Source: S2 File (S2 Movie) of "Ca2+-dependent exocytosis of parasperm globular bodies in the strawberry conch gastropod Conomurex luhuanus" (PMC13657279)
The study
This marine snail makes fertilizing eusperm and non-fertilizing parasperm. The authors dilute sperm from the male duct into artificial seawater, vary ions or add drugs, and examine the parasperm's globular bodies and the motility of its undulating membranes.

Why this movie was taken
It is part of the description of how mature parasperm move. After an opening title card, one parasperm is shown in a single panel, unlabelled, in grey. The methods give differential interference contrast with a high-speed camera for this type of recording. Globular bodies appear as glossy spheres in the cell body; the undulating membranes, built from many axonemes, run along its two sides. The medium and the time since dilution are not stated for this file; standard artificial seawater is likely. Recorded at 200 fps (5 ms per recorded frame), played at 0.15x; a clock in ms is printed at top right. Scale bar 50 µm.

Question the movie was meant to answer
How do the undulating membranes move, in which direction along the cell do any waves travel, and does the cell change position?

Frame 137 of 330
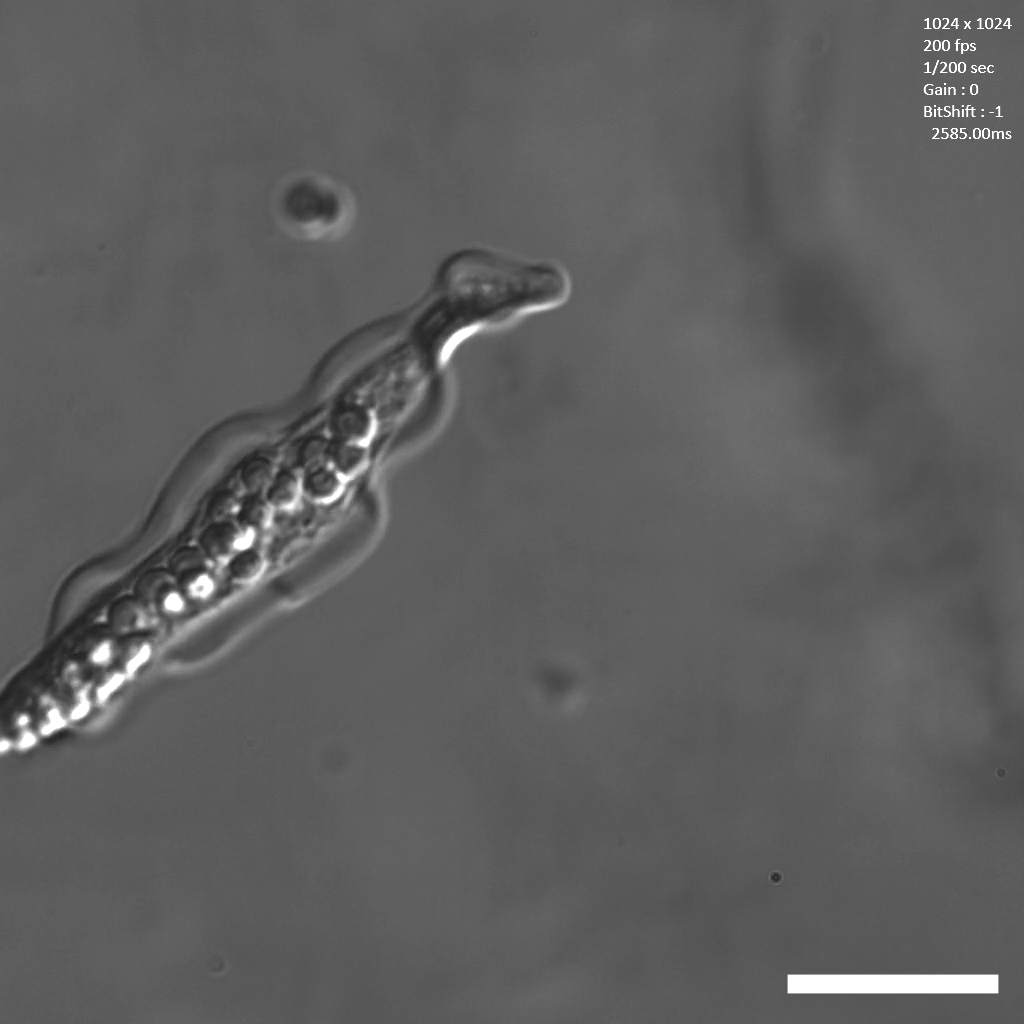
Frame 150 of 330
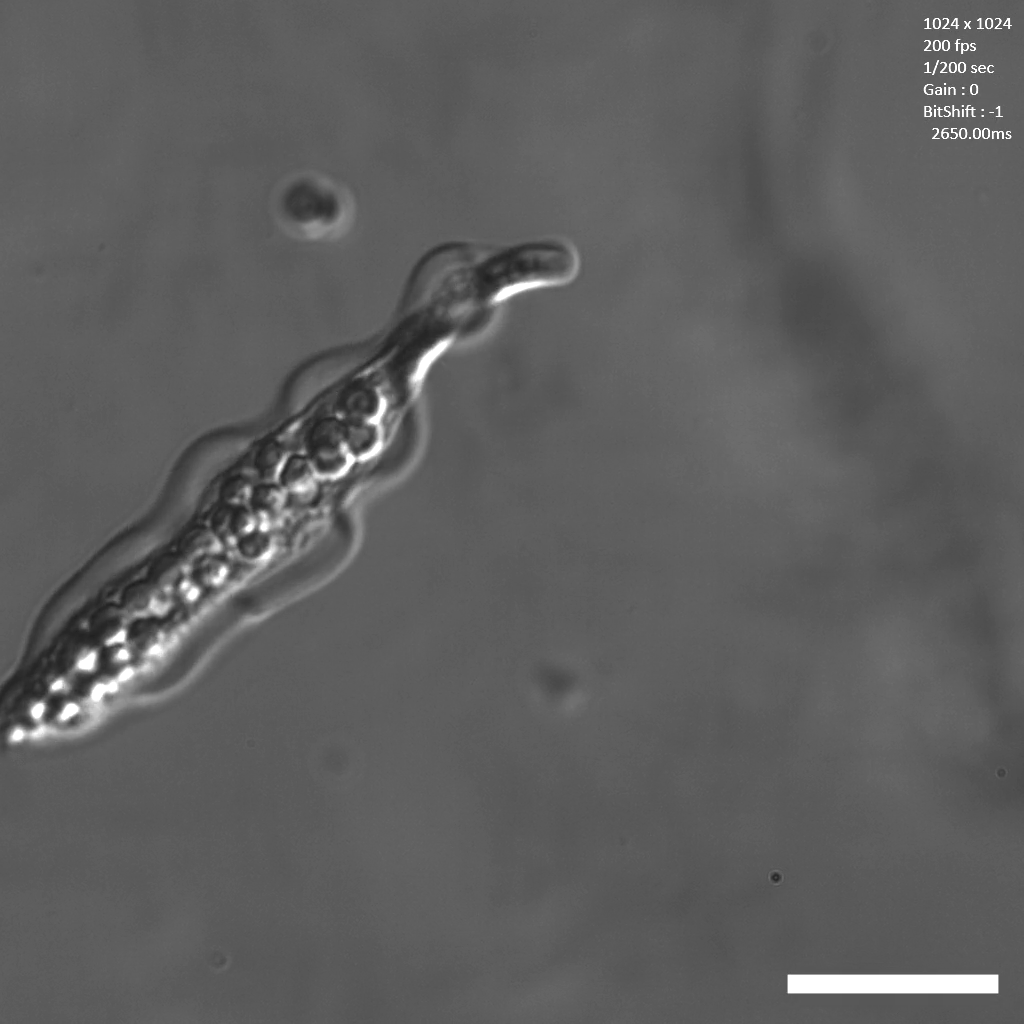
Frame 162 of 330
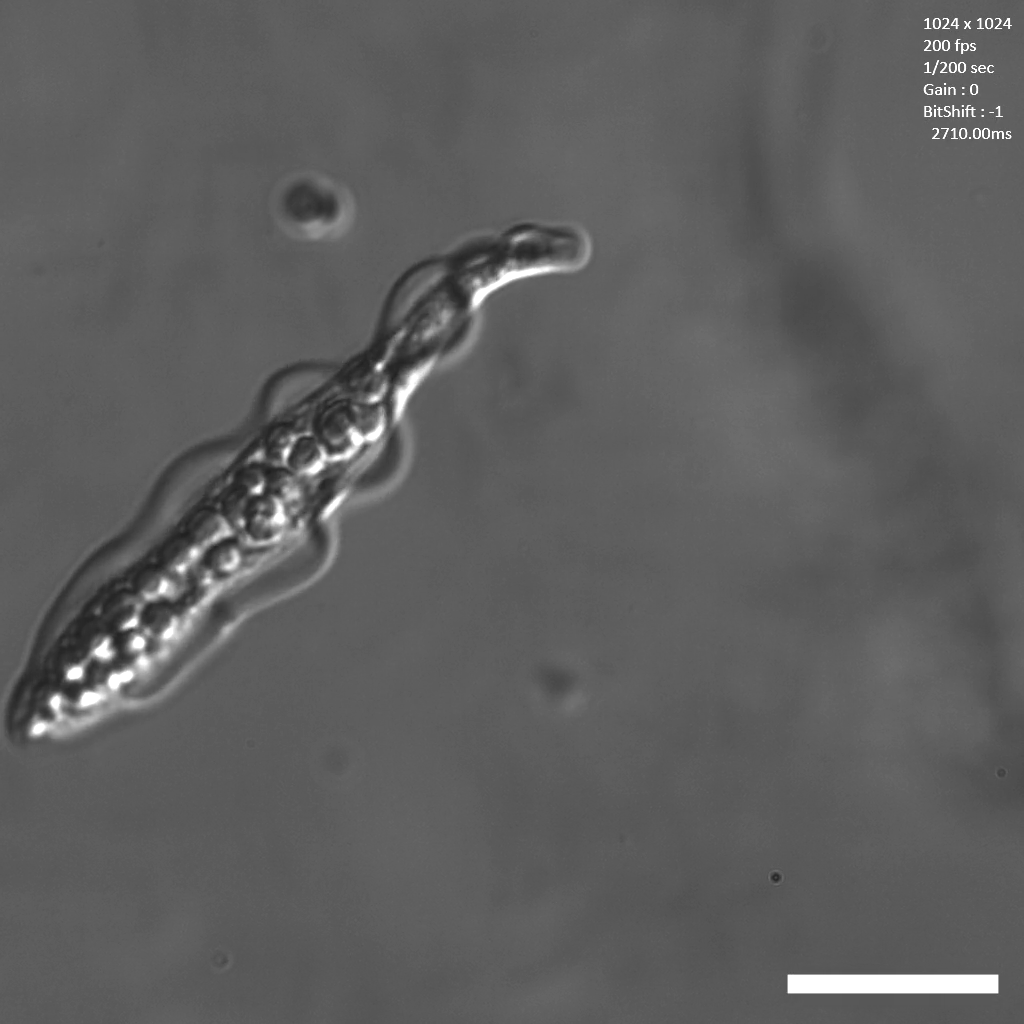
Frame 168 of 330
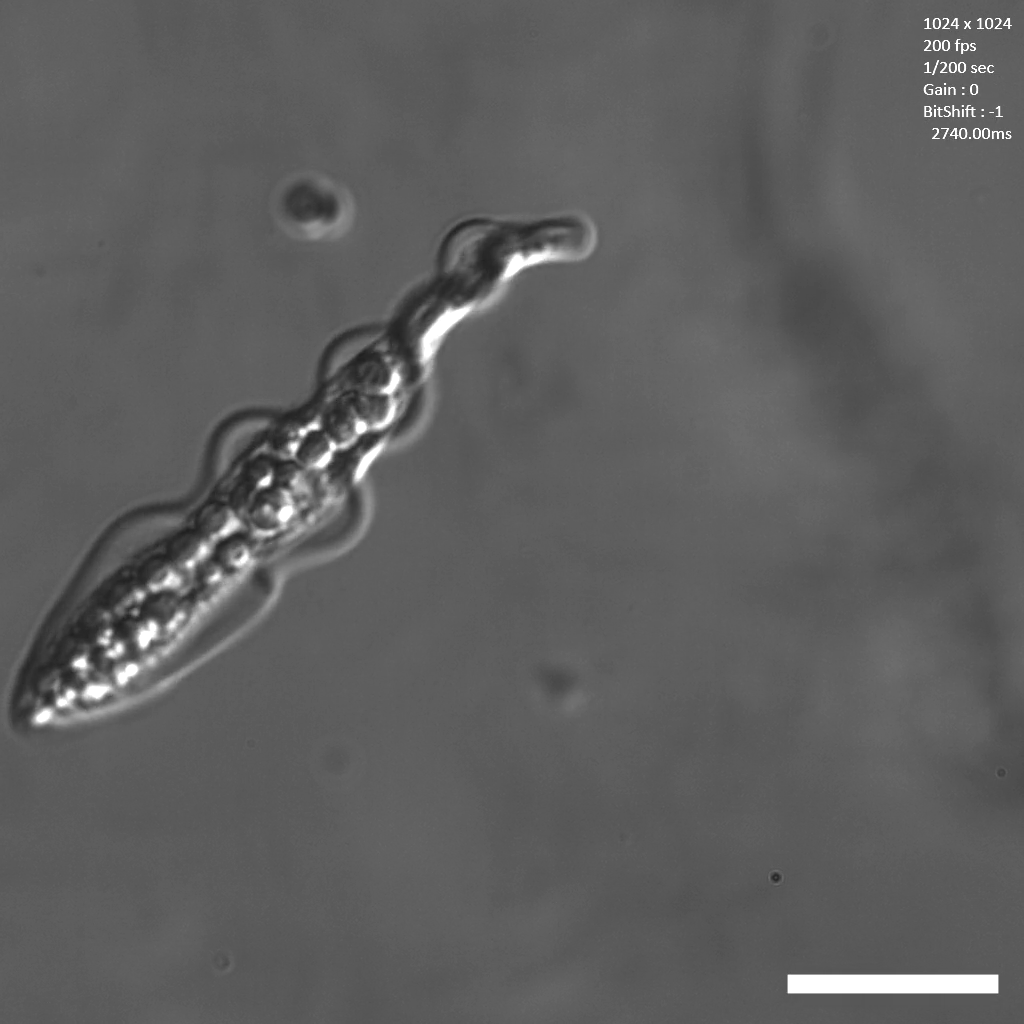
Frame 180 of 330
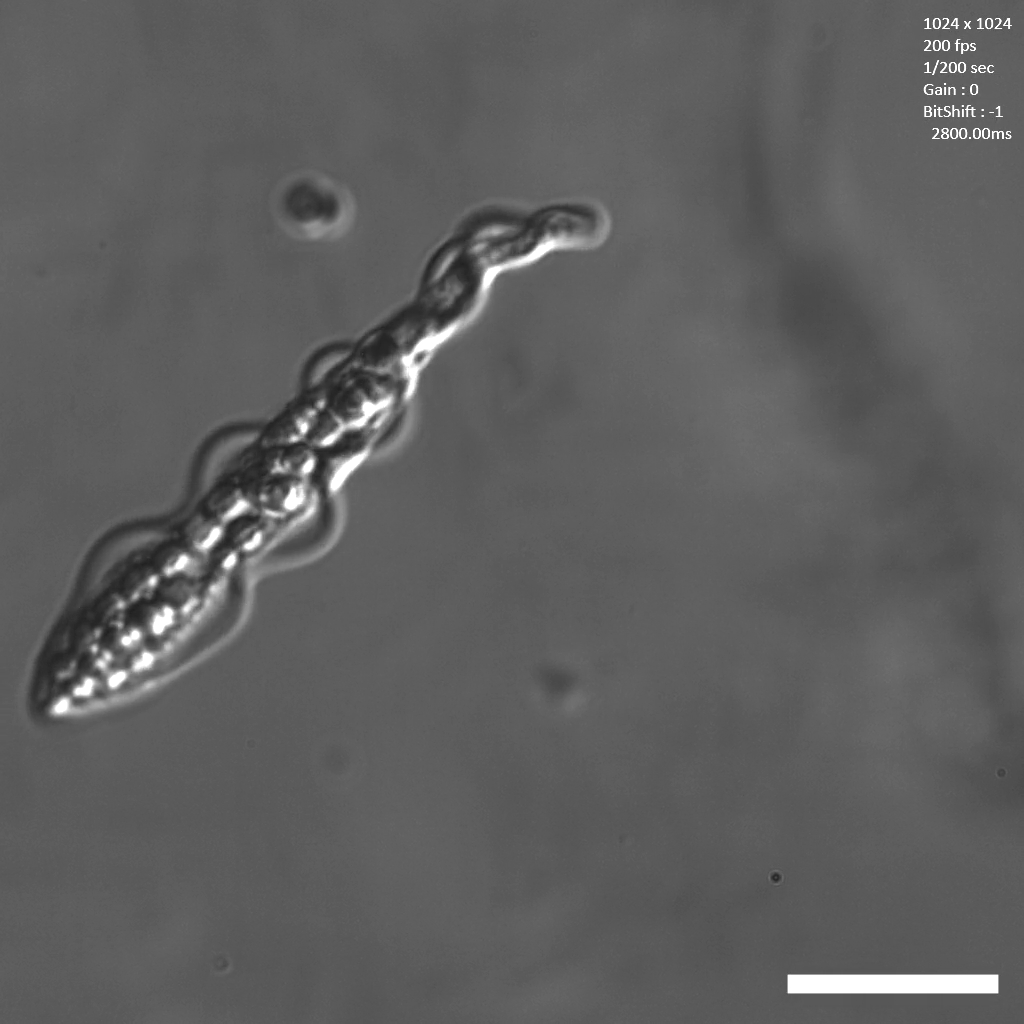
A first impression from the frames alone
Bends begin beside the posterior tip, probably at the far ends of the axonemes. Seen: low bends appear close to the leading tip, grow across the neck and run rearward with no counter-running wave. Known from earlier work cited in the notes: axonemes in this species grow from the anterior toward the posterior, which is the leading end here. Inference: waves would then start distally and run toward the base, whereas most sperm flagella start bends at the base. The steady stream of such waves suggests the distal end is acting as pacemaker, rather than giving an occasional reversed beat.

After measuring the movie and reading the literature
Snail parasperm waves run from rear to front
In one fast-swimming snail parasperm, 50 of 53 measured membrane waves ran from the leading rear end toward the trailing front end, and about half could be followed back to within 20 µm of the tip; the same laboratory reported this wave direction and the axoneme layout in 2022 and left the starting mechanism open.

The deciding tests come first: whether the distal axoneme ends set the rhythm needs cutting or holding the tip, or serial electron microscopy there. None can be run on this film, so cause is untested.

The movie shows one strawberry conch parasperm swimming with its flattened posterior end in front. The first reader saw bends arise beside the leading tip on both flanks and run rearward, and inferred that they start at the far ends of the axonemes.

The direction holds. Along a curved axis that follows the tip, 50 of 53 waves ran rearward; the three exceptions fall where the outline fails on the faint membrane. Time reversal and shuffling behaved as they should, and still debris excludes drift.

The origin holds less well. Asking that each crest be visible and arrive later farther from the tip, I could follow 10 of 53 waves to within 10 µm, 17 more to within 20 µm, and 26 not that far. In the reader's interval the upper flank was traced within 20 µm in 7 of 7 waves, 3 of them within 10; the lower flank in 3 of 7, none within 10. By eye, though, a lower-flank bend does appear 10-13 µm from the tip. Upper-flank amplitude grows from 0.46 µm near the tip to 1.8 µm at 15 µm, with delay from 2 µm on; the lower flank shows no delay for 15 µm. The tip also swings as a unit, and the last several micrometres are not resolved. So near-tip initiation is likely in this cell, not shown for every wave or both flanks.

The anatomical half rests on an earlier study by the same laboratory: basal bodies lie anteriorly and distal axoneme ends are anchored in the posterior streak. Waves starting near the leading tip would then run from distal end to base. A pacemaker is one explanation; a tip that is simply the easiest place to bend is another.

The puzzle is the authors' own. The source paper uses this file to show posterior-to-anterior propagation and reports how calcium and potassium bias it. The 2022 paper reported the same waves and wrote that it is not clear how waves could be initiated from both ends. Trypanosome cilia are a known tip-to-base case.

What remains is small: a partial map of bend growth near the tip in one cell advancing at 72 µm/s, against a published backward mean of 24.5 ± 10.6 µm/s. The companion movie shows no cell end, so nothing has been repeated. No figure image could be opened.

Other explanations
1. Waves come around the joined tip or from the underside, or begin farther back out of plane. For: membranes join at the posterior end; flanks at 6 µm move coherently (0.64-0.92) at 0.35-0.45 cycle apart; 26 of 53 waves not traced below 20 µm. Against: on the upper flank amplitude grows from low values near the tip; an arriving wave should already be large. About 20%.
2. Passive tip swing supplies the lowest near-tip signal. For: flat delay for 15 µm on one flank in frames 137-198 and 260-305. Against: real delay on the other flank. Likely true of part of the signal, and it is why earlier zero onsets were dropped; it cannot explain the travelling waves.
3. Leading end is really anterior. For: older literature disagreed. Against: the trailing end is rounded and packed with globular bodies, and the title card says backward swimming. About 3%.
4. Camera or tracking artefact in direction. Against: still debris, time-reversal and shuffle controls, symmetric tracking. Under 1%.
5. Mixed axoneme polarity. Not excluded by the movie; 2022 electron microscopy argues against it. About 5%.

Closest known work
Nearest: PMC9271582 (Frontiers 2022, opened), same species and laboratory. Same: fast backward swimming with waves from the flattened posterior to the round anterior end (its Fig 6 and Video S2, text and legend only); anterior basal bodies; distal ends anchored posteriorly; one cell with waves from both ends. It says: "It is not clear how the waves could be initiated from both anterior and posterior ends". Different: backward speed 24.5 ± 10.6 µm/s against 72 µm/s here. Left as new: only the measured growth and delay within 20-30 µm of the tip, in one cell.
PMC9536576 (opened): trypanosome cilia beat tip-to-base and can switch; one protist cilium, not many axonemes.
PMC11971395 (title and opening only): proximal-distal asymmetries in trypanosomatid axonemes.
PMC10061002 (title and opening only): calcium and calaxin in bend initiation, ascidian sperm.

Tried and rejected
First kymograph had a doubled distance axis; corrected in a check. The a check onsets (median 5.7 µm on both flanks) were rejected because the zeros follow rigid tip swing, the axis was straight over a bent neck, and its tracker favoured rearward travel; the stricter curved-axis count in a check replaced them and lowered the claim. The outline jumps on the faint membrane around frames 61-120 and 205-260, so those stretches are weak. Phase delays over 40-60 µm or more wrap and were not read as reversals. S1 as a forward-swimming contrast: orientation unmarked. Searches for reversed waves in other parasperm or sperm gave no closer open paper.

